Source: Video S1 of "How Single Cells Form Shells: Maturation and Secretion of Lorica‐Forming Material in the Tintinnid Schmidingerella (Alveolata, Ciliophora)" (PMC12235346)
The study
The authors use electron microscopy and live light microscopy on a cultured strain (SPMC 176, Northeast Pacific) of the marine planktonic ciliate Schmidingerella, which lives in a shell (lorica). They study how the shell-forming material matures in dividing cells, how it is released, and how a new lorica is built.

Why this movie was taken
It is part of the live observations of freely swimming cells. It shows a morphostatic (non-dividing) specimen and a very late divider before and after cell division; the anterior division product is called the proter, the posterior one the opisthe. No stain or fluorescent marker is mentioned; contrast is dark field under a stereo microscope (up to 115×). Such observations were made at about 22°C in wells with water about 1 cm deep. A finished typical lorica of this strain is about 200 µm long with an opening about 80 µm wide. Title cards separate or introduce sections. Frame interval, playback speed and scale are not stated.

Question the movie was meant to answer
How do a non-dividing cell, a very late divider and the cells after division swim, and do they differ?

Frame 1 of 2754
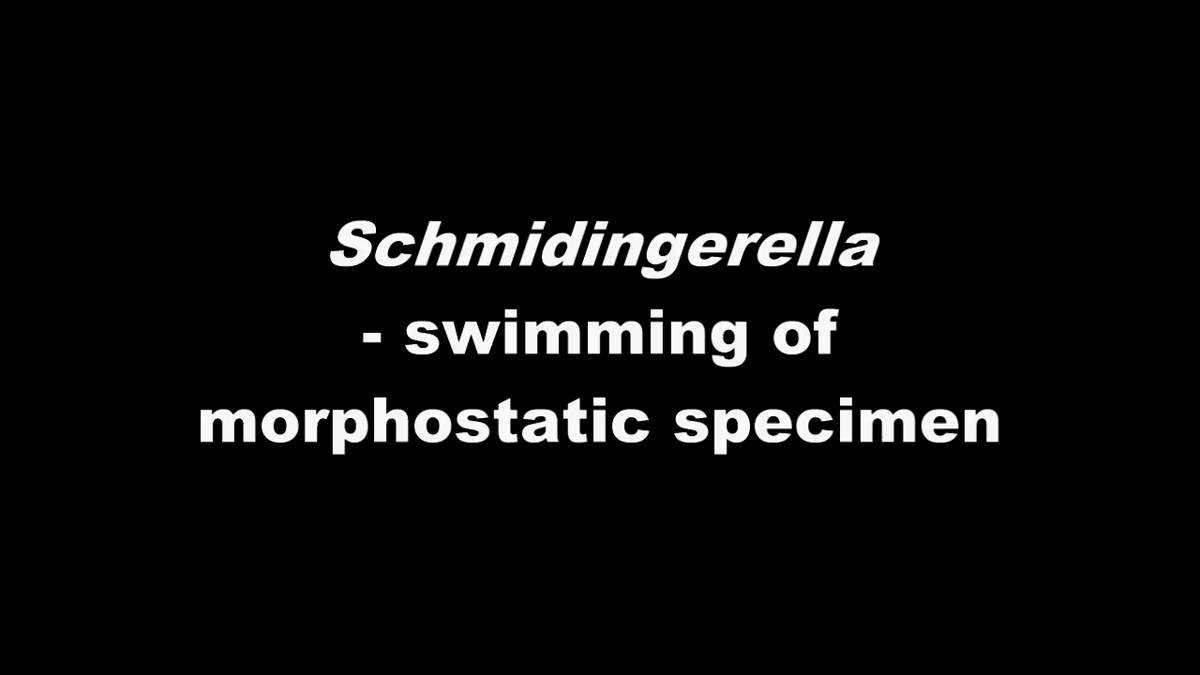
Schmidingerella is a single-celled planktonic ciliate that carries its own house. The cell sits inside a vase-shaped lorica, about 200 µm long in this strain, and in tintinnids generally it is anchored to the inner wall by a contractile stalk. At its front end, a ring of compound cilia, the adoral membranelles, projects through the roughly 80 µm opening. Their coordinated beat is known to pull cell and lorica through the water while driving food particles toward the mouth, so one motor serves both swimming and feeding. The stalk can withdraw the cell into the shell.

Division changes this arrangement. The posterior half builds a second oral apparatus, so a very late divider carries two sets of membranelles. In tintinnids the posterior daughter, the opisthe, typically keeps the old lorica, while the anterior proter leaves and must secrete a new one from material stockpiled before division. Extra membranelles, changed load and loss of the shell could each alter propulsion, which is what comparing swimming before and after division can reveal.

No cell is visible yet: the title announces a morphostatic, non-dividing specimen. It should give the baseline of one cell with one membranelle ring in a finished lorica.

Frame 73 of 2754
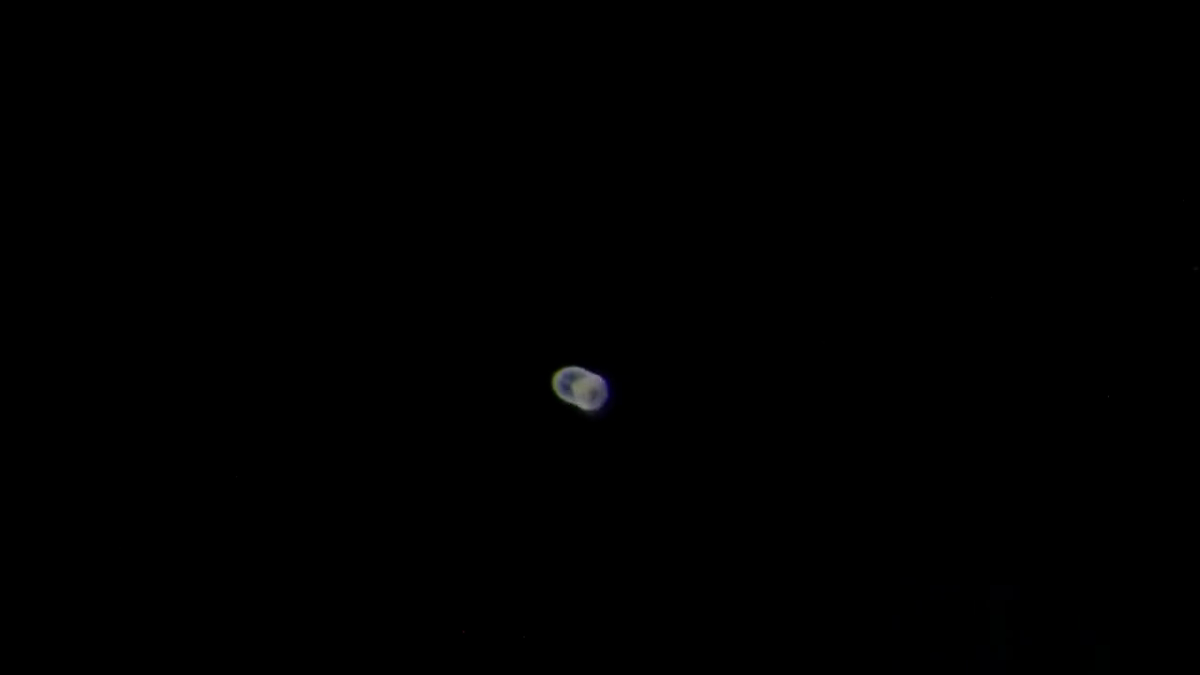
The non-dividing cell is now in view inside its finished lorica, the baseline arrangement of one cell, presumably with a single working membranelle ring. In dark field, the thin lorica wall scatters light as a pale outline. The denser body toward one end is probably the cell packed with cytoplasm and food vacuoles, and the darker region beside it is probably water-filled space in the shell. That space is expected, because a tintinnid does not fill its lorica and needs room to withdraw on its stalk.

The outline is only about one and a half times longer than wide, whereas a finished lorica is about 2.5 times as long as its opening is wide. The shell is therefore probably tilted toward or away from the viewer, as a cell swimming freely in centimetre-deep water can be. The individual membranelles are not resolved, so I cannot yet say which end leads, and a single view of the animal gives no speed or path.

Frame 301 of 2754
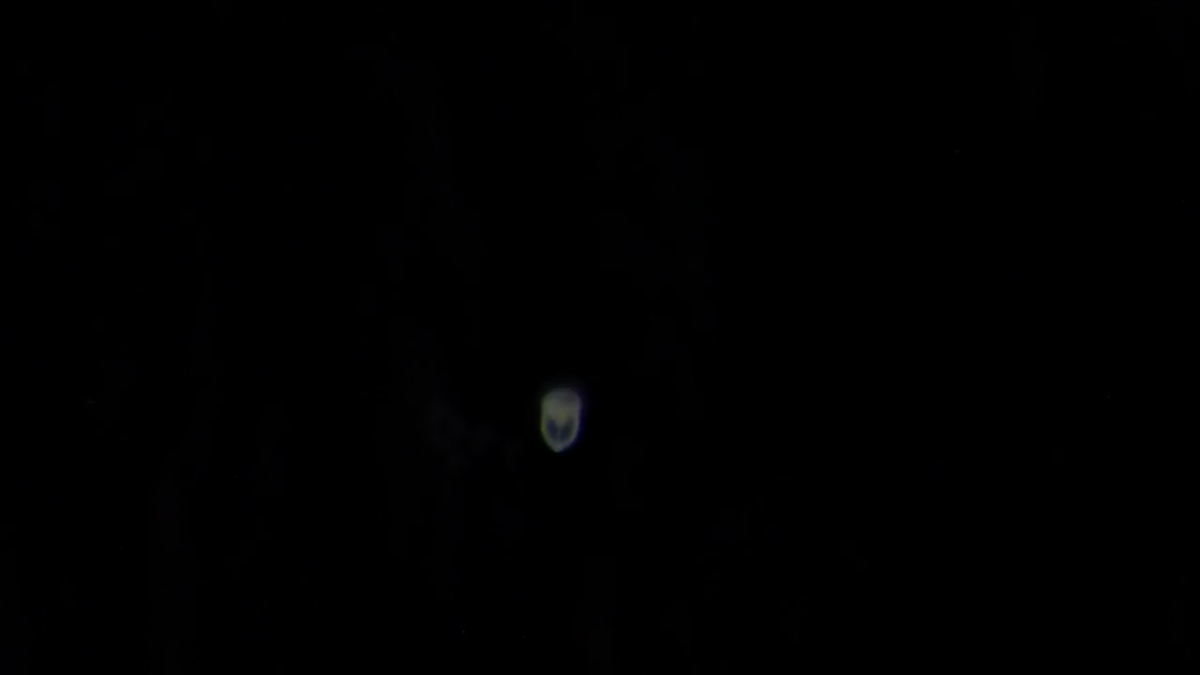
The non-dividing cell swims steadily with its membranelles working at the lorica opening. Side-on views show the broad open end capped by diffuse scatter, probably the beating membranelles. Behind it, the dense cell body tapers into the water-filled space toward the shell's pointed posterior end, as expected if it narrows into the stalk. The cell is extended at the opening in every side view, with no sign of withdrawal.

Relative to a faint, blurred clump and the background streaks that move with it, the cell gains about 7.5 lorica lengths in 155 frames, opening-first, while straying only about 0.6 lorica length to either side. The animal stays near mid-view, so the stage was probably moved to follow it. In tintinnids generally, the membranelles pull the shell along behind them.

The lorica axis repeatedly swings to either side of this course, which fits a helical path. Near the end the cell turns nearly end-on and then across its course, and its advance in projection almost stops; it is probably swimming partly in depth or turning. The final dimming is a fade of the footage, not the cell. This is the baseline for the divider.

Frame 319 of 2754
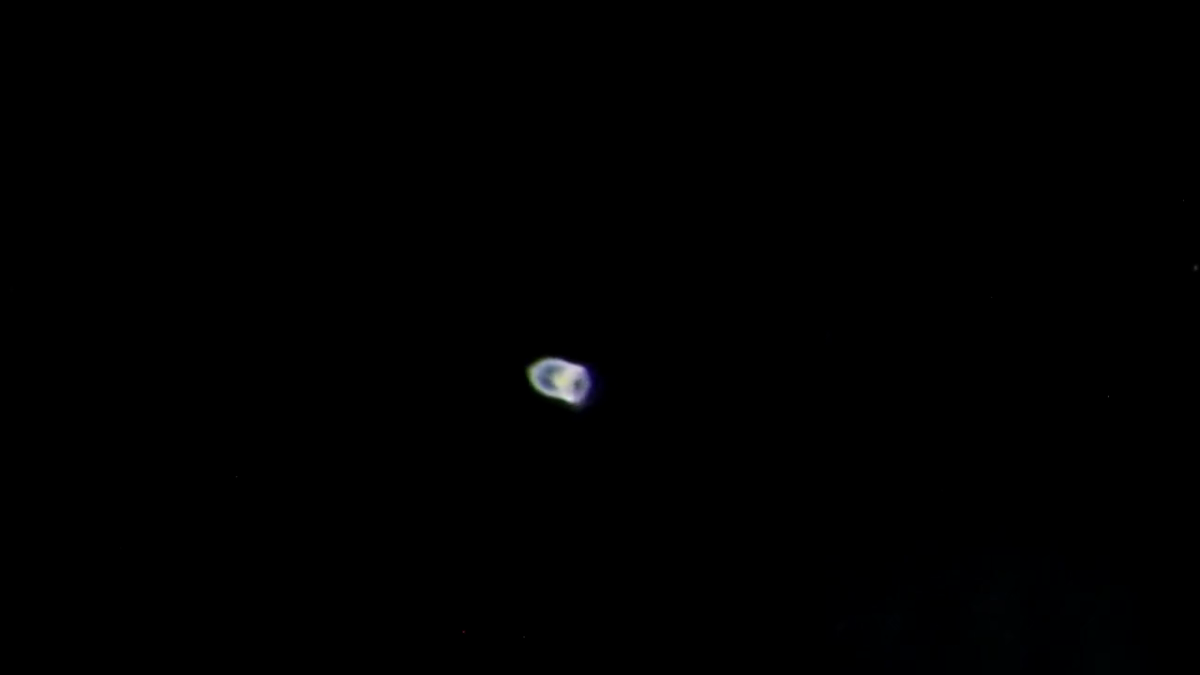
The swimming cell turns its lorica axis from nearly end-on to oblique within a few frames. At first it presents an almost circular outline, about as wide as the lorica was in side view. The opening then comes into view as a disc facing partly toward the viewer, and the shell lies obliquely. This fits the lorica's round cross-section and a steep swing of the swimming axis, as on a helical path or in a turn.

The oblique view shows a darker centre within a bright rim at the opening, probably the peristomial field encircled by the membranelle zone. Behind it, the cell body narrows into the shell, so the cell remains extended, its feeding end at the opening.

The footage faded to black just before, and these views match the opening views of the first sequence almost exactly. This is therefore the same non-dividing cell shown again from the start of its run, not a new individual or a later stage.

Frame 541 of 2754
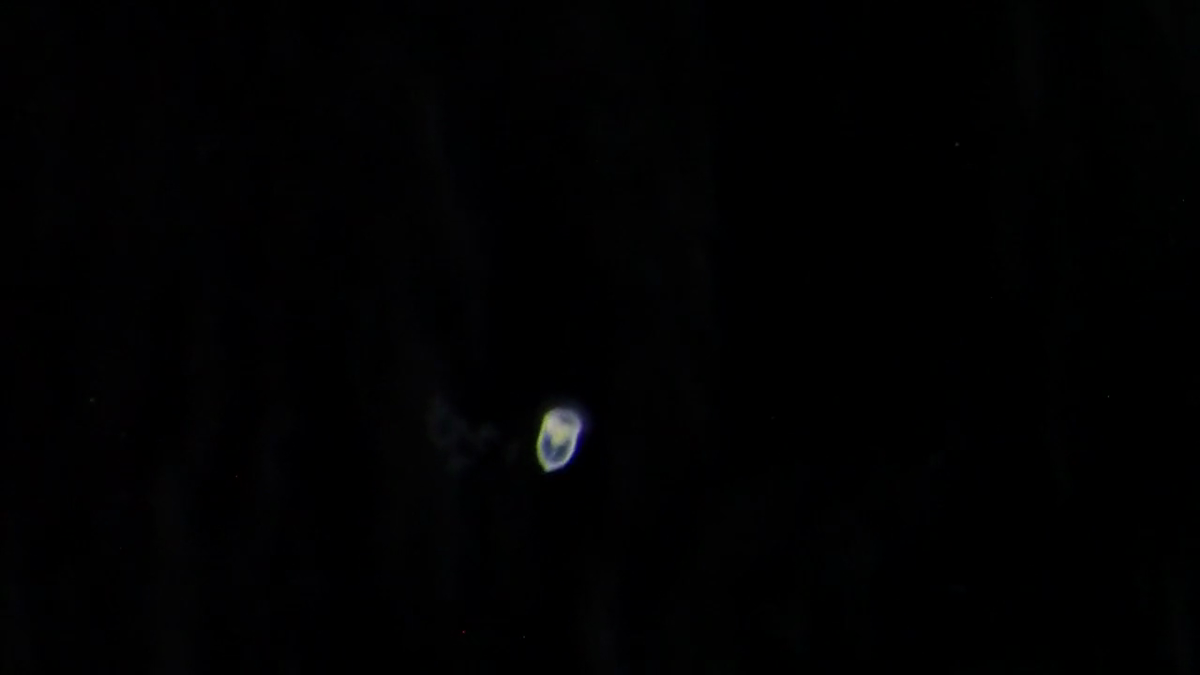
The non-dividing cell keeps a fairly straight net course even though its lorica axis swings widely. A faint clump ahead of the opening ends up behind the cell, which gains between four and five lorica lengths on it in about 110 frames, or about 0.9 mm if the lorica is 200 µm long and the clump is stationary. Most of this gain comes in the first 65 frames or so; the cell then turns end-on and swings across its course with little further advance in projection. Before that turn the shell points alternately to either side of one heading, which favours a helical path. In ciliates, helices usually arise when cilia produce off-axis thrust and rotation; here the membranelles probably do both. The turn at the end could be the widest swing of the helix or a change of course.

This run repeats the first sequence view for view, so it is the same swim shown twice and adds no second individual or independent measurement.

The clearest side views show one compact cell body filling the anterior part of the lorica and tapering backward, with a pointed, largely empty posterior, as expected in a non-divider. The cell stays extended throughout, with no visible withdrawal.

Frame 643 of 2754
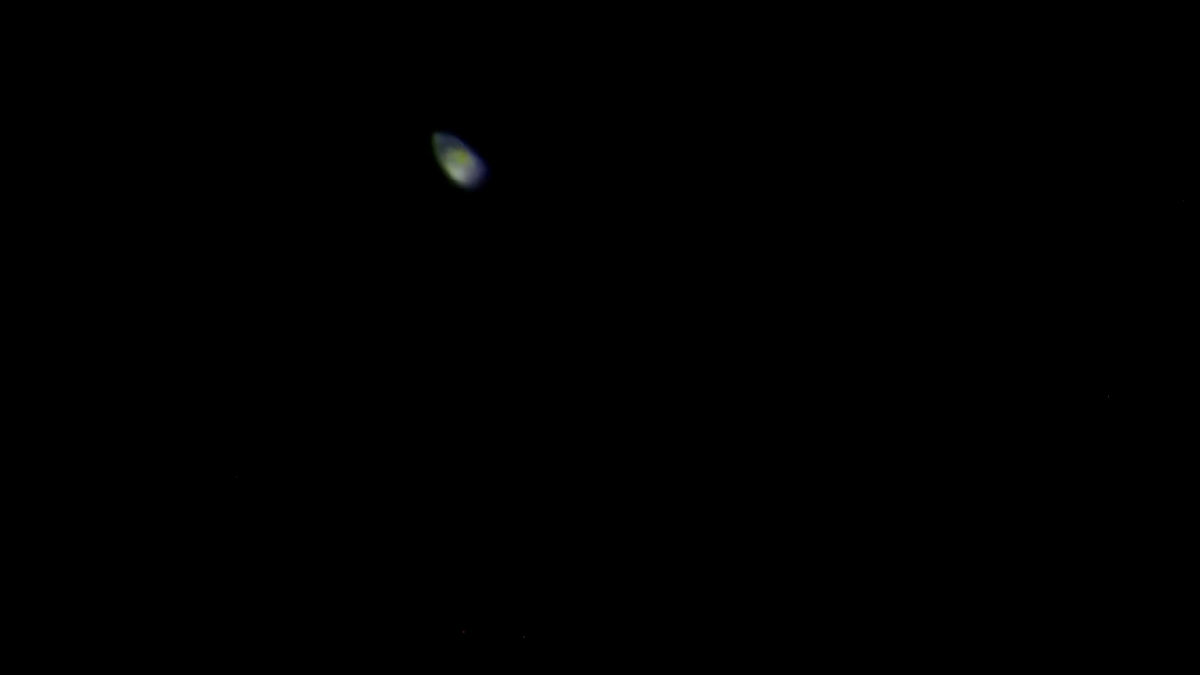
A late divider, as the new title calls it, is now swimming in the parental lorica, still moved by membranelles at the opening. In the first clear views, scattering material fills much of the shell's width, with a bright mass at the opening and a second dense spot behind it. These could be the proter in front and the opisthe behind, but the second spot could equally be food vacuoles. Neither a cleavage furrow nor a second membranelle zone is resolved.

Within 17 frames the lorica axis swings by roughly a right angle, and the cell shifts by a little over one shell length, ending with its opening facing the direction of displacement. The divider can therefore still reorient its shell widely, whether through a helical swing or a turn. If two membranelle rings are beating, their combined thrust might alter this path, but with no drifting particle as a reference, I cannot yet compare its speed with the non-divider's.

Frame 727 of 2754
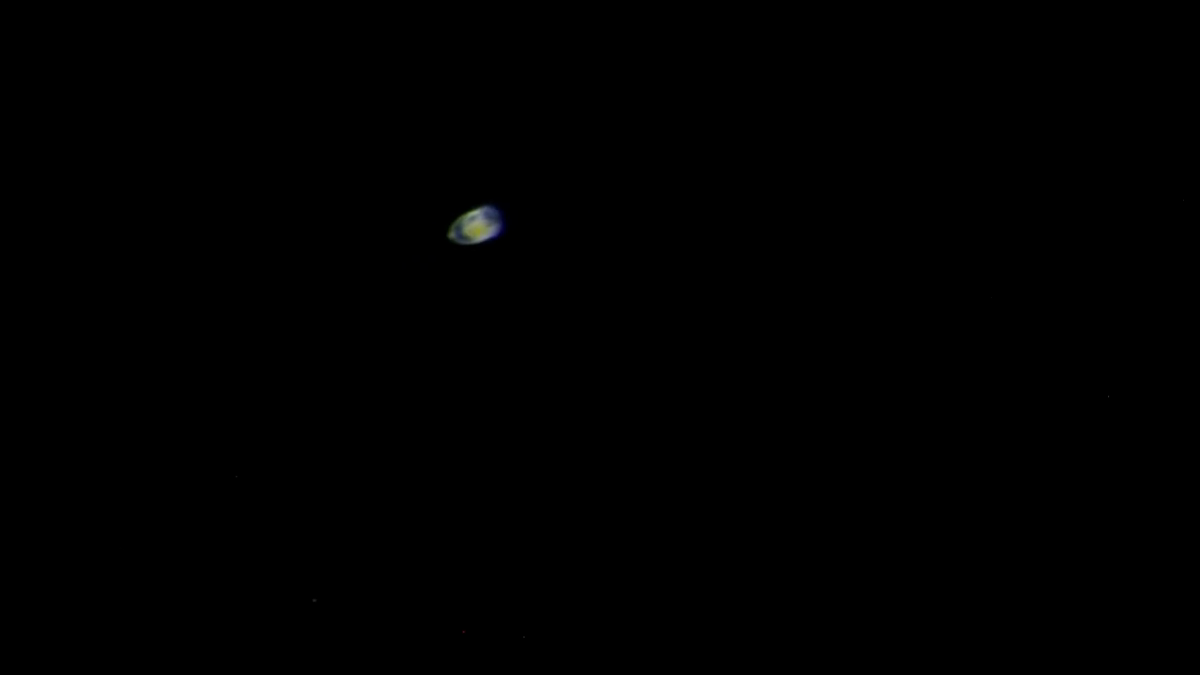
The very late divider is turning through wide loops, so its combined membranelle thrust probably has a strong off-axis component. The lorica opening points along its travel, then reverses as the shell passes through a foreshortened view, leads back the opposite way, and is now coming round again. Within 84 frames the divider covers at least six lorica lengths in projection, yet ends less than one from its start in the view. One drifting speck hints at stage movement or water flow, but measured against it the cell still loops, gaining only about two lorica lengths.

The non-divider swung its axis too but kept a clearer net heading. Two beating oral apparatuses could cause this difference, but a wide helix seen nearly end-on, or ordinary turning, would look similar. The apparent slowing coincides with foreshortening, so it may be motion toward or away from the viewer. The divider remains one unit in its shell; no separation is visible.

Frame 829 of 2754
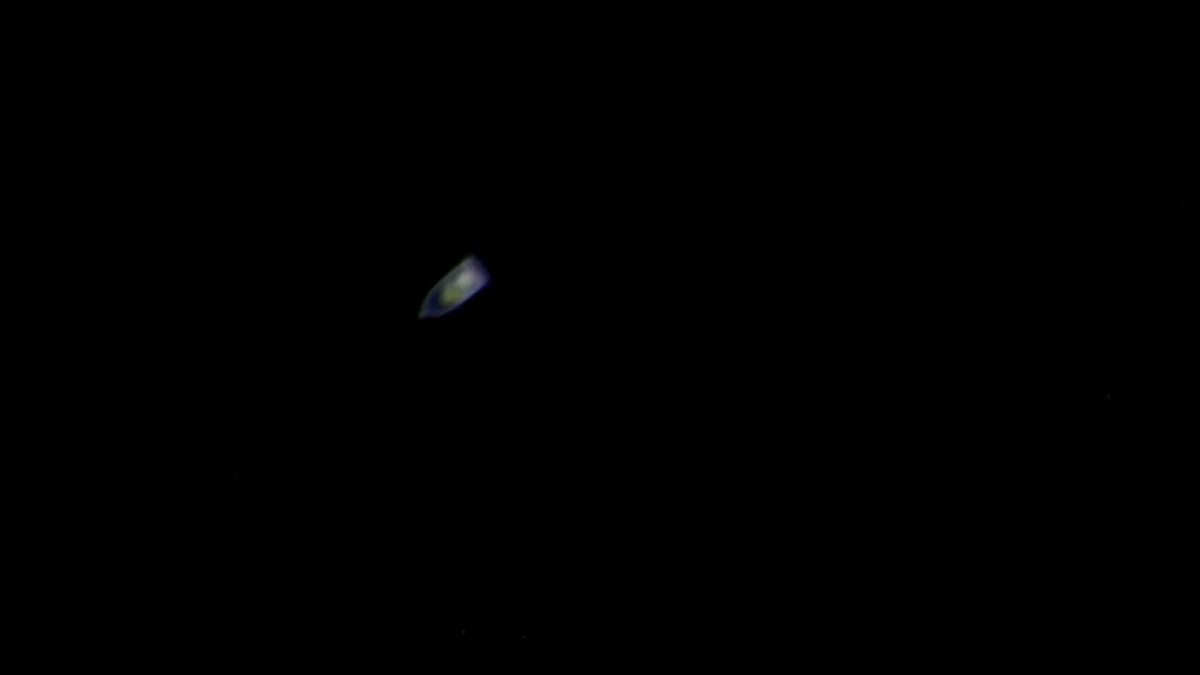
The very late divider completes another wide loop in the parental lorica, so its looping is a sustained mode rather than one chance turn. Its membranelles pull it opening-first for about 2.5 lorica lengths in 17 frames. It then turns nearly end-on and moves little in projection, runs back almost as fast with the opening leading, and passes end-on a second time. By now it heads the original way again, a little over one length from where this interval began. The loop takes about 90 frames, close to the time of the loop before, and its resolved parts turn in the same sense.

Because side-on legs alternate with an end-on turn, part of the loop runs in depth. This weakens my earlier suggestion of a helix seen end-on, which should keep a steadier tilt; a tight, low-pitch helix seen from the side, or circling, fits better. Uneven thrust from two membranelle rings could produce it, but that remains a guess.

A bright mass at the opening and a second dense region behind it recur in successive side views. They fit proter and opisthe, though food vacuoles could form the second, and no furrow or separation is visible.

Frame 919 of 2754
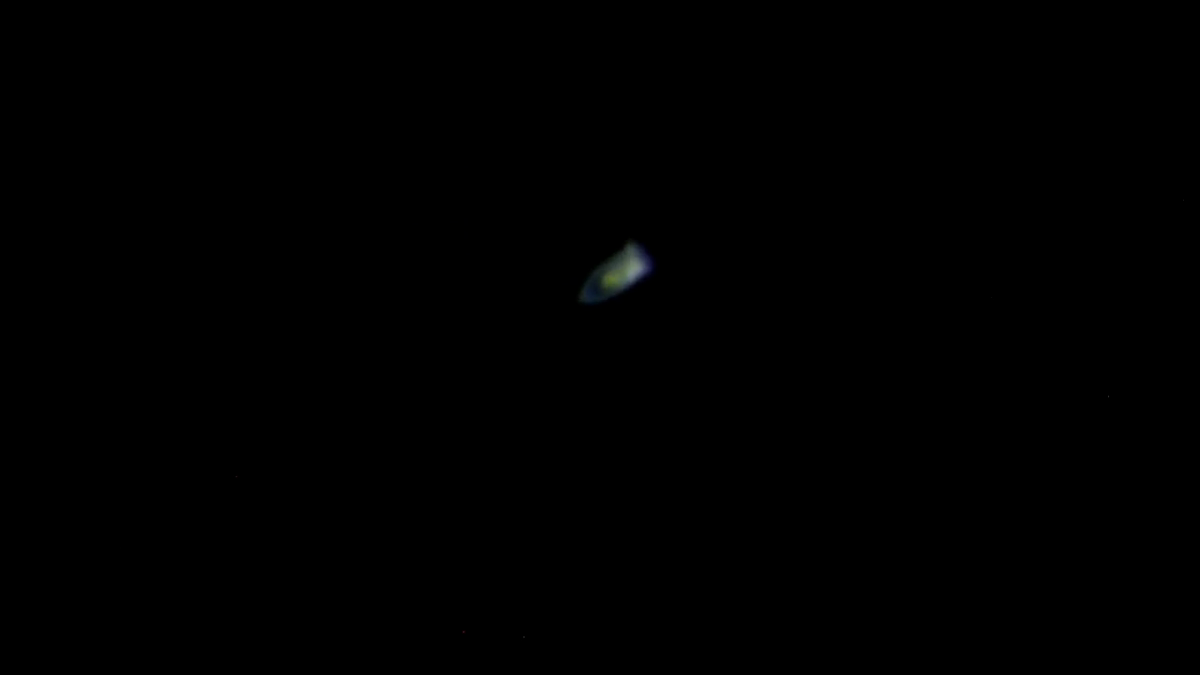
The very late divider keeps looping as one unit, so its membranelles remain effective although division is close. It runs opening-first for about three lorica lengths in 20 frames, turns through a strongly foreshortened view, and runs back the opposite way. A second foreshortened turn then brings it round to its original heading. The cell can be followed throughout, and the loop again takes about 85 to 90 frames in the same rotational sense as before. This repeat strengthens circling or a tight, low-pitch helix, with part of each arc in depth. The loop ends about two lorica lengths from where it began, although no reference particle shows how much of that is the cell's own advance.

On the return run, the bright mass at the opening is set apart from a second dense region by a dimmer zone. That strengthens the reading of a proter in front of an opisthe, although food vacuoles and viewing angle could produce a similar pattern. No daughter has left the lorica in these views.

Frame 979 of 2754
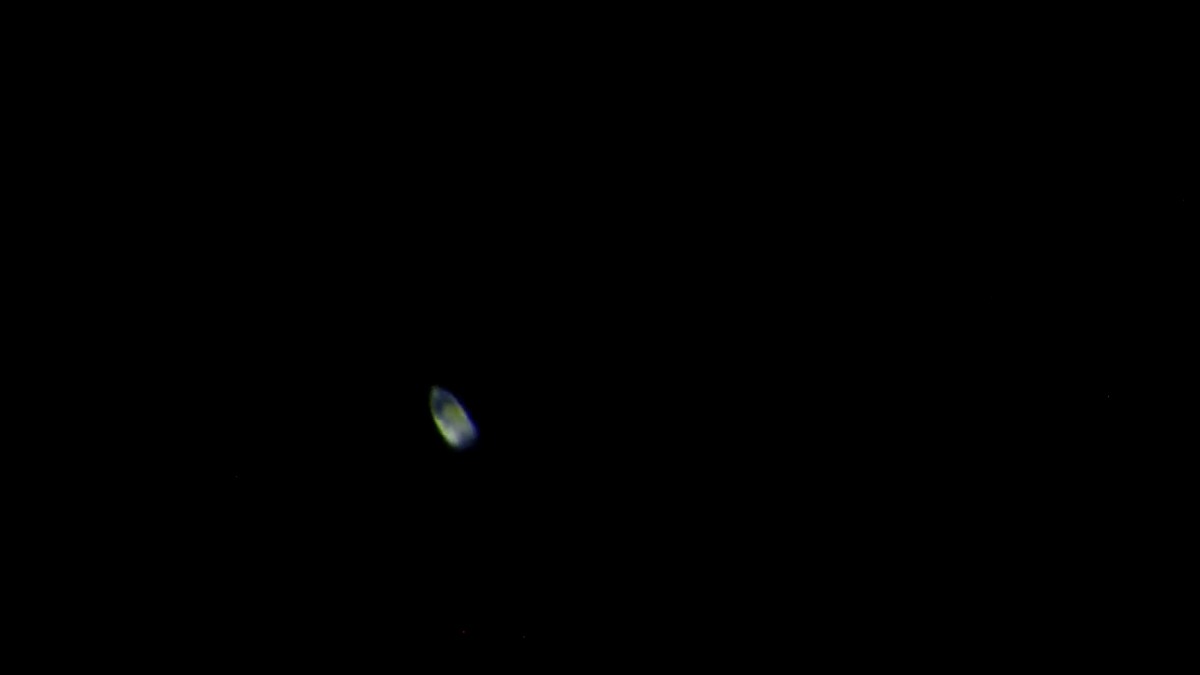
The very late divider makes about three quarters of a turn in one rotational sense, so it is probably circling under a steady turning torque rather than swinging from side to side about one heading. Its opening leads throughout, passing once through a shortened, tilted view, and it covers more than six lorica lengths in projection within 60 frames but ends only about 2.5 from its start. The arc is roughly three lorica lengths across, about 0.6 mm if the shell is 200 µm long. Because most views are nearly side-on, this turn lies largely across the line of sight; that revives a tight, low-pitch helix seen roughly along its axis, which I had played down. Uneven thrust from two membranelle rings could supply the torque, but this remains a guess.

During the return leg, a dimmer, oblique zone again separates the dense mass at the opening from a second one behind. Its recurrence at several angles favours two daughters, although the rear mass's different tint could mean algal food. Neither has left the lorica.

